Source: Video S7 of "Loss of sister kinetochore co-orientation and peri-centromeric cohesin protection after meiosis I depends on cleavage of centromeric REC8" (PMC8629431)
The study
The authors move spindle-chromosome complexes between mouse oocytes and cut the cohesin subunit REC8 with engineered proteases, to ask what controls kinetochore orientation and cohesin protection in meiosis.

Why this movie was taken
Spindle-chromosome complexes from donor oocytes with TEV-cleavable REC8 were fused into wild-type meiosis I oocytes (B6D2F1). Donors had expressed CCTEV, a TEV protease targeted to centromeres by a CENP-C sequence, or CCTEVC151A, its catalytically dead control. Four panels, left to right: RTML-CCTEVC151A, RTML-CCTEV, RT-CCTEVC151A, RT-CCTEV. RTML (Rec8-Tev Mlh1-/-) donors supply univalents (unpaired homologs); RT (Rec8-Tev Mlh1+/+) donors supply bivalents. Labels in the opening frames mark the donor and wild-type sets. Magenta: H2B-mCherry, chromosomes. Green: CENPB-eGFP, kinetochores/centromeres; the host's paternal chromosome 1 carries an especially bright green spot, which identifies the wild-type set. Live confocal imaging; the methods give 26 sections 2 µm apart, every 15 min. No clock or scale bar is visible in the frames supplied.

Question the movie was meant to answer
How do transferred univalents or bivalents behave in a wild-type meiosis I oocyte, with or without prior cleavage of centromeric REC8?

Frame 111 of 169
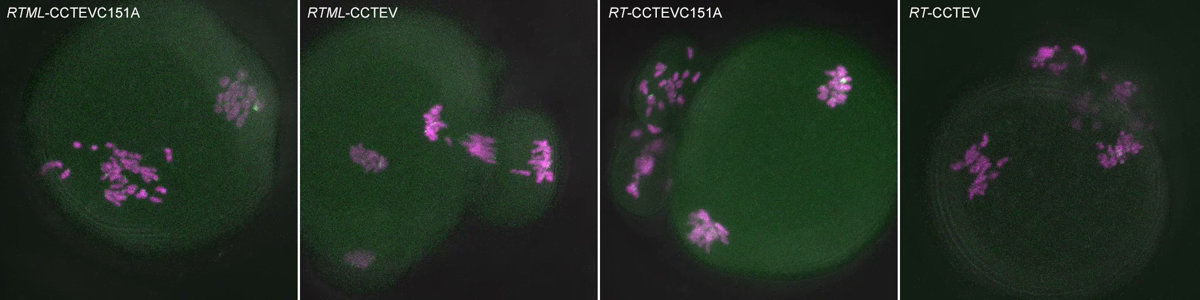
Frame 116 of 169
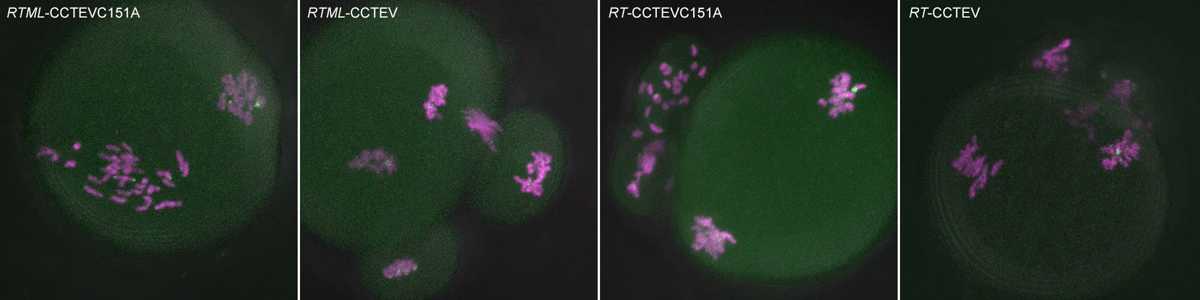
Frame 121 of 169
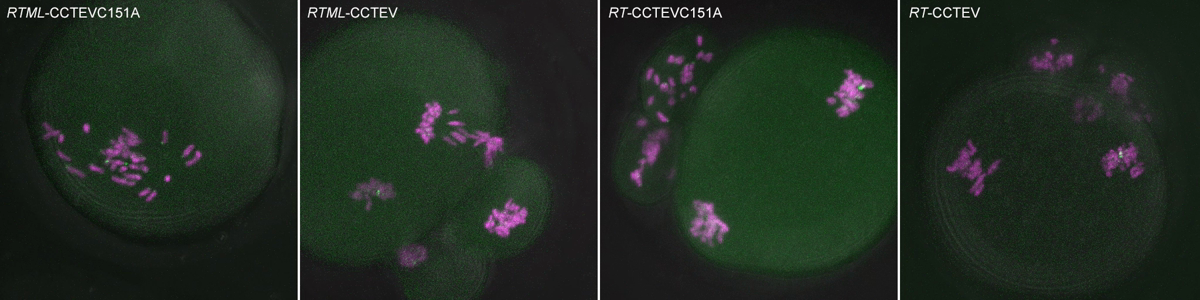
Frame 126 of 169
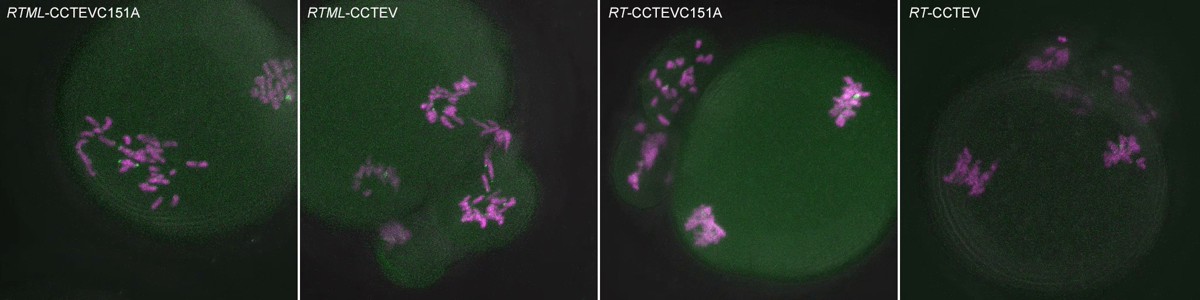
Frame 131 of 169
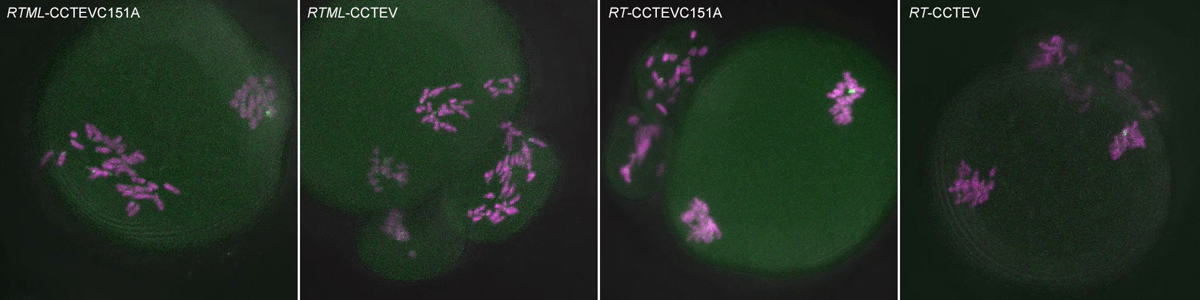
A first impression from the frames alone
The same centromeric protease leads to opposite meiosis II outcomes in univalents and bivalents. Seen: RT-CCTEV donor chromosomes regain a comb-like band of parallel bodies (111-169). RTML-CCTEV donor rods never form a plate (131-169) although the wild-type set beside them stays gathered. Established: bipolar tension in meiosis II needs sisters that are still joined. Inference: cutting centromeric REC8 may not itself remove all pericentromeric cohesion. Sister biorientation in meiosis I, or longer exposure to residual protease, may determine whether it is lost. The arrest lengths differ by about 3 h, so the comparison is confounded.

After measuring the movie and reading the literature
Protease-cut univalents scatter while cut bivalents realign
In one filmed egg cell of each kind, chromosomes from transferred pairs whose centromere glue had been cut lined up again in the second division, while those from unpaired chromosomes were still scattered when filming stopped about three hours after the first division; the authors had already counted the underlying contrast on fixed chromosomes.

A bivalent is two homologs joined by chiasmata; a univalent is one homolog, two sisters, alone. The first reader saw that after a centromere-targeted protease cut REC8, products of bivalents lined up in meiosis II while products of univalents scattered.

What could not be tested comes first. The film has one oocyte per arm, no REC8 or spindle label, and no arm matched for delay. It cannot show cause.

What is seen: 34 real time points. In 1 of 1 RT-CCTEV oocyte the donor set dispersed (7.2-8.9 um at 120-150 min after anaphase), then gathered from about 180 min into a comb-like band (3.9 um). In 1 of 1 RTML-CCTEV oocyte the donor set stayed dispersed, 7.6-9.7 um at 8 of 8 points, until recording ended at about 190 min; the wild-type set beside it was compact by about 139 min. The ordering holds at three thresholds. Rods became thinner, as single chromatids should be, but RT widths were threshold-dependent, so this is only suggestive.

Two measurements narrow the claim. The RT-CCTEV set was itself equally scattered at 120-150 min. The dead-protease RT donor also dispersed and was compact only 13 time points after anaphase. 'Never forms a plate' is therefore too strong.

The 3 h confound is mistaken. Figure 7 stamps show that panels run on different clocks; anaphase fell at about 575 and 611 min after meiotic resumption, 36 min apart. Matching was by eye.

The source paper already did the deciding experiment. Spreads gave medians of 22.5 single chromatids in RTML-CCTEV (n=12) and 2.5 in RT-CCTEV (n=20), the latter not significantly above the dead control. Figure 5 shows that the protease bi-orients univalents but not bivalents; Figure 6 shows dyads staying joined under it, which supports the reader's inference that it does not itself remove all pericentromeric cohesion. Figure S6 tests forced division of Mlh1-null oocytes with intact REC8, and the authors state that direct loss and loss through bi-orientation remain unseparated.

Other movies do not repeat the contrast (0 of 4). Related sets scatter after losing sister linkage, although one set without SGOL2 protection largely regathers. The nearest outside paper, PMC3898714, used the same tool without transfer.

Commitment: chromatids versus dyads as the group difference, about 90%, resting on the paper's spreads; loss of linkage as the main cause of scatter in this oocyte, about 75%, inferred. The only addition is a one-oocyte-per-arm description of live alignment, so interest is low.

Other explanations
Not mutually exclusive; figures are chances of being a major cause.
1. RTML set filmed too briefly and would gather later, fully or in part: about 25%. For: RT-CCTEV and RT-CCTEVC151A donors scatter first and the control needs at least as long; a mmc10 panel regathers. Against: WT set in the same cytoplasm compact by about 139 min; thin rods.
2. Longer arrest or protease exposure: about 5%. The 3 h came from reading panels on one clock; stamps give about 36 min, paper means 664+/-88 vs 609+/-84 min. Unequal mRNA dose or donor exposure is not excluded.
3. Defective anaphase or spindle damage scattering the set independently of cohesion: about 10%. For: a lagging midzone mass at frames 98-126. Against: nothing direct; spindles not imaged.
4. Mlh1-/- background: about 3%. Against: 1 of 1 Mlh1-/- forced-MI panel regathers. But that condition still gives a median 5.5 single chromatids (Fig S6E, n=14).
5. Projection or focus: about 3%. Against: WT set in the same cell as control, stable across thresholds.

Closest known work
Nearest: PMC8629431 (source, opened): same oocytes and same contrast, counted on spreads. Left as new: only the live description of donor MII alignment in 1 oocyte per arm. 
Next: PMC3898714 (opened, selected passages): same CCTEV tool in Mlh1-/- Rec8-TEV oocytes; univalents congress and divide, TEV-made chromatids shuttle along the MI spindle. No transfer, and no MII comparison with CCTEV bivalents in passages read. 
PMC8013787 (opened, selected passages): tension is dispensable for centromeric cohesin removal at MII in yeast and mouse oocytes; different step. 
PMC4066400 (search abstract only): yeast Sgo1 leaves pericentromeres under tension.

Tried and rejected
Peak counting of chromatids: failed its positive control (30-31 of about 40 univalents). Integrated intensity as DNA content: not used (projection, depth, bleaching). RT-CCTEV body width: threshold-dependent (6.9 vs 4.4 px), so no RT/RTML width comparison is claimed. WT set of RT cell after about frame 130: box clips it. RT-C151A donor at frames 78 and 83: off the image edge, ignored. RTML-C151A stills: match uncertain, not used. Frame matching is by eye because figures are not available to scripts. Earlier idea that the protease slows dyad realignment: weakened by the dead-protease control.

